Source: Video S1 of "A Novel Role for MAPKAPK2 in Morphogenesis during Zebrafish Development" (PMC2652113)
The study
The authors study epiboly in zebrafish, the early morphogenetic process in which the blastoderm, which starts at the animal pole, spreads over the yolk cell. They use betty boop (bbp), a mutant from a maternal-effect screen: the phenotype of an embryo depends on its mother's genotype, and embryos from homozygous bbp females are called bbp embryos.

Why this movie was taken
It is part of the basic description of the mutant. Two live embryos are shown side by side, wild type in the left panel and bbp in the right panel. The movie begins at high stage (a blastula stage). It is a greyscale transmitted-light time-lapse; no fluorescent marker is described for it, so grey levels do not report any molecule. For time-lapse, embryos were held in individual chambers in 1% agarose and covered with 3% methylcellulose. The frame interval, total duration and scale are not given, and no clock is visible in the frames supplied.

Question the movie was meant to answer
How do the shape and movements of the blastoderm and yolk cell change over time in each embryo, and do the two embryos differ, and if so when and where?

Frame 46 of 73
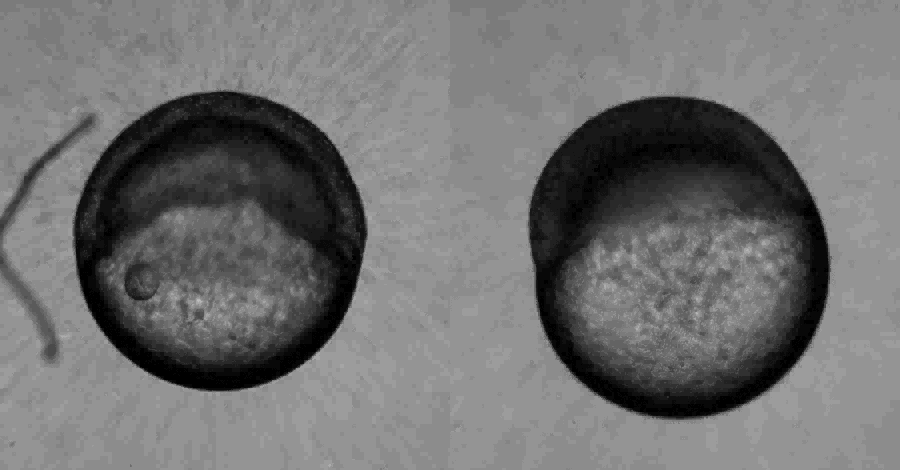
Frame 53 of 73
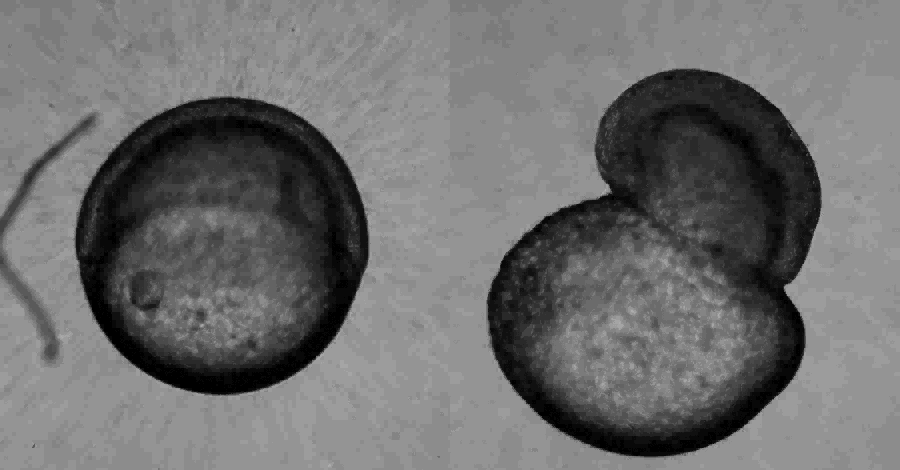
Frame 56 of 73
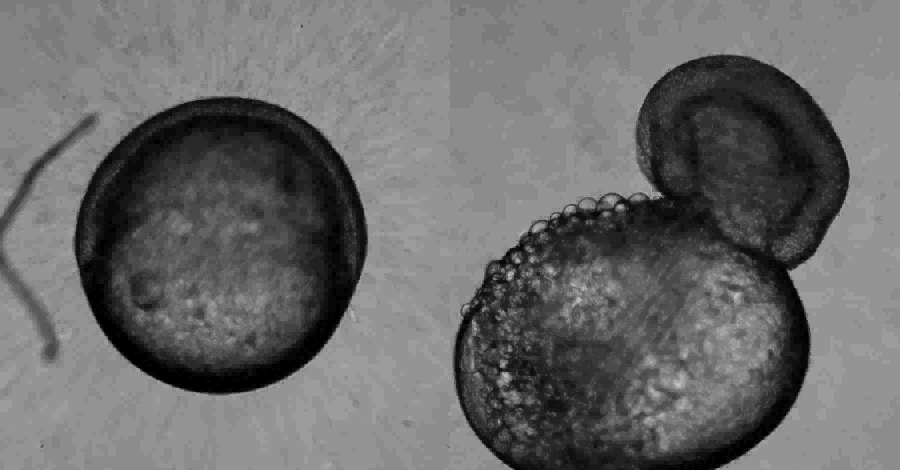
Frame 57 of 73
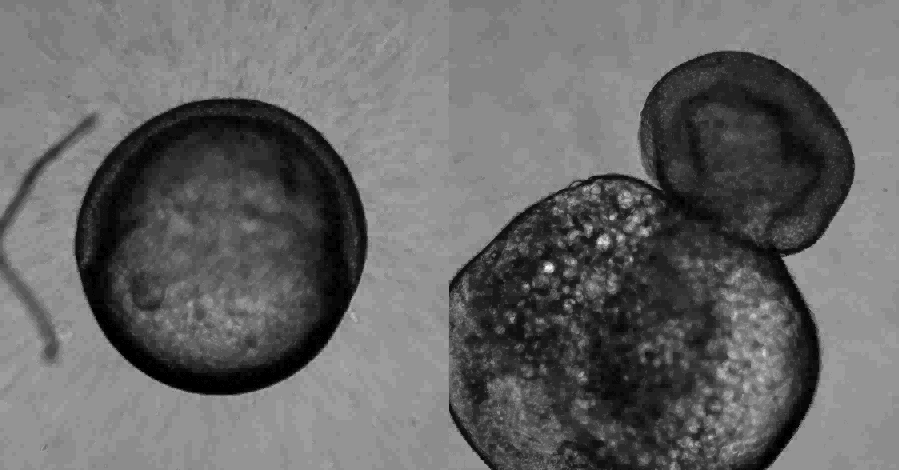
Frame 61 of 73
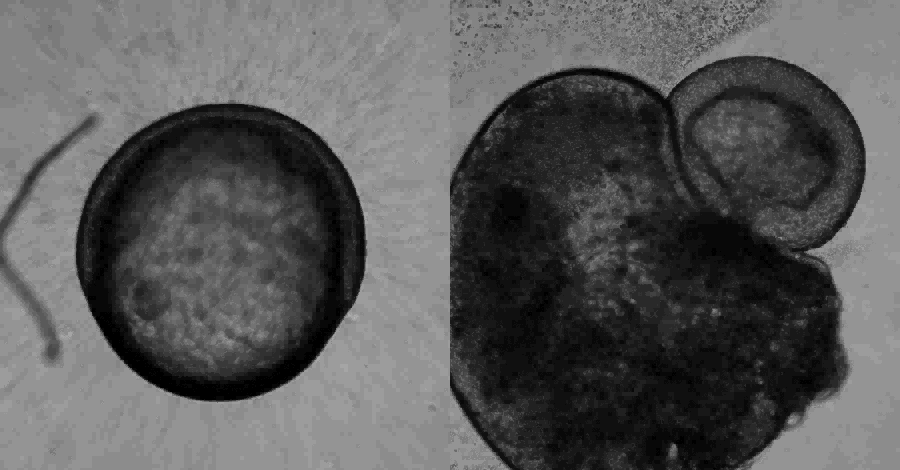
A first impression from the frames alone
Contraction runs away where ring tension would oppose epiboly. Frames show: earlier indentations were shallow and reversible. Between about 50 and 53 both flanks draw in and the embryo becomes two lobes, with the bbp margin still near or just short of the equator. Wild type is past the equator and later closes over the yolk without pinching. Known: a circumferential ring beyond the equator tends to slide toward the vegetal pole, helping closure. Inference: the same tension before the equator would pull animalward and squeeze yolk out from under the cap, and narrowing would make further narrowing easier. bbp could thus have a normal-strength ring that tightens too early relative to margin position, instead of one that is simply too strong.

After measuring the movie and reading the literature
Mutant fish embryo pinches in two mid-yolk
In one filmed mutant fish embryo, the edge of the cell cap tightens within minutes, just before it reaches the widest part of the yolk on average, and the embryo becomes two lobes; the paper already reports this as premature tightening, and the proposed geometric reason is untested.

First, what could not be tested. The claim that a normal-strength ring runs away because it tightens before the equator needs tension at matched latitude, induced contraction on either side of the equator, and delayed contraction in bbp. None can be done with these movies, and several measurements lean against it.

The event itself is real, in one bbp embryo. Shallow marginal dents of about 8-10 px come and go at frames 3, 12, 26 and 47, returning to the 2-3 px baseline. Between frames 51 and 52 both flanks give way, left to 33 px and right to 13 px, and the embryo becomes two-lobed; yolk blebs follow at 53-54. The wild-type outline stays near baseline.

The mean margin angle was 79-84 degrees over frames 48-51, 6-11 degrees short of the equator. But the margin was tilted, and its left side was at or beyond the equator at frame 48. Wild type was only a few degrees past the equator at that time, had passed the mutant's pre-pinch latitude near frame 26 without denting, and does not close within this movie.

The pinch recurs directly in S3 (1 of 1 bbp) and in 9 of 12 dominant-negative p38 embryos, with 0 of 4 controls; S2 is consistent but indirect. Latitude at the pinch was readable by eye in only 4 of the 9 p38 embryos: about 80-96 degrees, one of them past the equator. Onsets ranged over about 34 frames, or 170 minutes. The 3 non-pinching p38 embryos passed the equator, but they may just have been inhibited less.

Against geometry alone: no acceleration is resolved, the first step being the largest left-notch increment over frames 51-55; the mean angle fell only a few degrees while the plane tilted; the pinch is lopsided, and in S3 and several p38 embryos begins as a one-sided yolk lobe; bbp dents at blastula stages; and the paper reports raised marginal calcium. These favour abnormal contraction over a merely mistimed normal ring, though none measures tension.

"Too early" is the source paper's own conclusion, with this movie in Fig. 2. Premature ring contraction is also reported for nrz, and Rab5ab morphants arrest, constrict and burst. That the band pulls vegetally after the equator is stated in print. The bbp margin lags wild type in this one pair, so slowed advance may contribute.

Verdict: a real pinch, already reported with the "too early" reading. What remains is an untested geometric amplifier and one embryo's latitude trace. Figs 1, 4, 5, 6 and Video S4 were not opened.

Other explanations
(a) Normal-strength ring, only too early relative to margin position: about 10%. For: mean margin short of the equator in 1 of 1 S1 embryo; mean angle falls 84 to about 80 over frames 48-51, but with a large tilt change and only a few degrees; 3 of 3 non-pinching p38 embryos passed the equator by eye. Against: wild type passes the same latitude undented (1 of 1); bbp dents at blastula stages (frame 3, 61-62 degrees); left margin already at the equator; 1 of 4 readable S6 pinches past it; the paper says p38 pinches occur at or slightly after 50%; no acceleration; marginal calcium raised. The three surviving p38 embryos may simply have had less p38 inhibition.
(b) Slowed vegetal advance or membrane removal, the ring closing in place: about 12%. For: bbp lags wild type by about 24 frames at matched angle (n=1, tilt confounded); Rab5ab morphants arrest at 50%, constrict, retract animalward and burst. Against: endocytosis and microtubules look normal; constriction takes 20-30 min, not 3 h.
(c) Rupture first, collapse second: about 5%. For: in S3 and several S6 embryos the first visible event is a one-sided yolk lobe. Against: in S1 both flanks indent at 52 before blebs at 53-54; constriction persists in hypertonic medium.
(d) Rotation or viewing artefact: about 3% for the pinch; it remains a real error source for latitude.

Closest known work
Nearest: PMC2652113 (opened): same movie, same pinch, same premature-contraction idea; attributes it to unregulated force once the band forms at 50%, not to latitude geometry.
PMC4632309 (opened, passages): nrz knockdown releases calcium in the YSL and causes premature contraction of the actin-myosin ring that squeezes the embryo; different gene, no latitude argument in passages read.
PMC12912265 (opened, passages): after the blastoderm passes the equator the band contracts circumferentially to pull the EVL vegetally (citing Behrndt 2012, not opened); normal epiboly, not applied to bbp in passages read.
PMC8585776 (opened, passages): Rab5ab yolk morphants arrest at 50%, constrict ahead of the EVL, retract animalward, burst; same outcome, other cause.
mtx2 morphants: only through the source paper's Discussion.
Left as new: only a latitude trace for one embryo and an untested geometric reading.

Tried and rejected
Row-wise concavity failed at top and bottom rows; replaced by hull distance. Automatic neck width picks wrong pairs before the pinch and after rupture. Automatic circle fits on S6 failed for several embryos, so S6 latitudes are rough eye estimates in 4 of 9; the other 5 were too oblique or unclear. S6 onsets were read by eye from montages. Angles after frame 52 are not meaningful in bbp. Mean frame differences in S1 never fall to zero, so no duplicated frames; a time gap between 51 and 52 cannot be excluded. The idea that the trigger follows margin position rather than time is not kept as a claim: position is confounded with actin-band assembly.

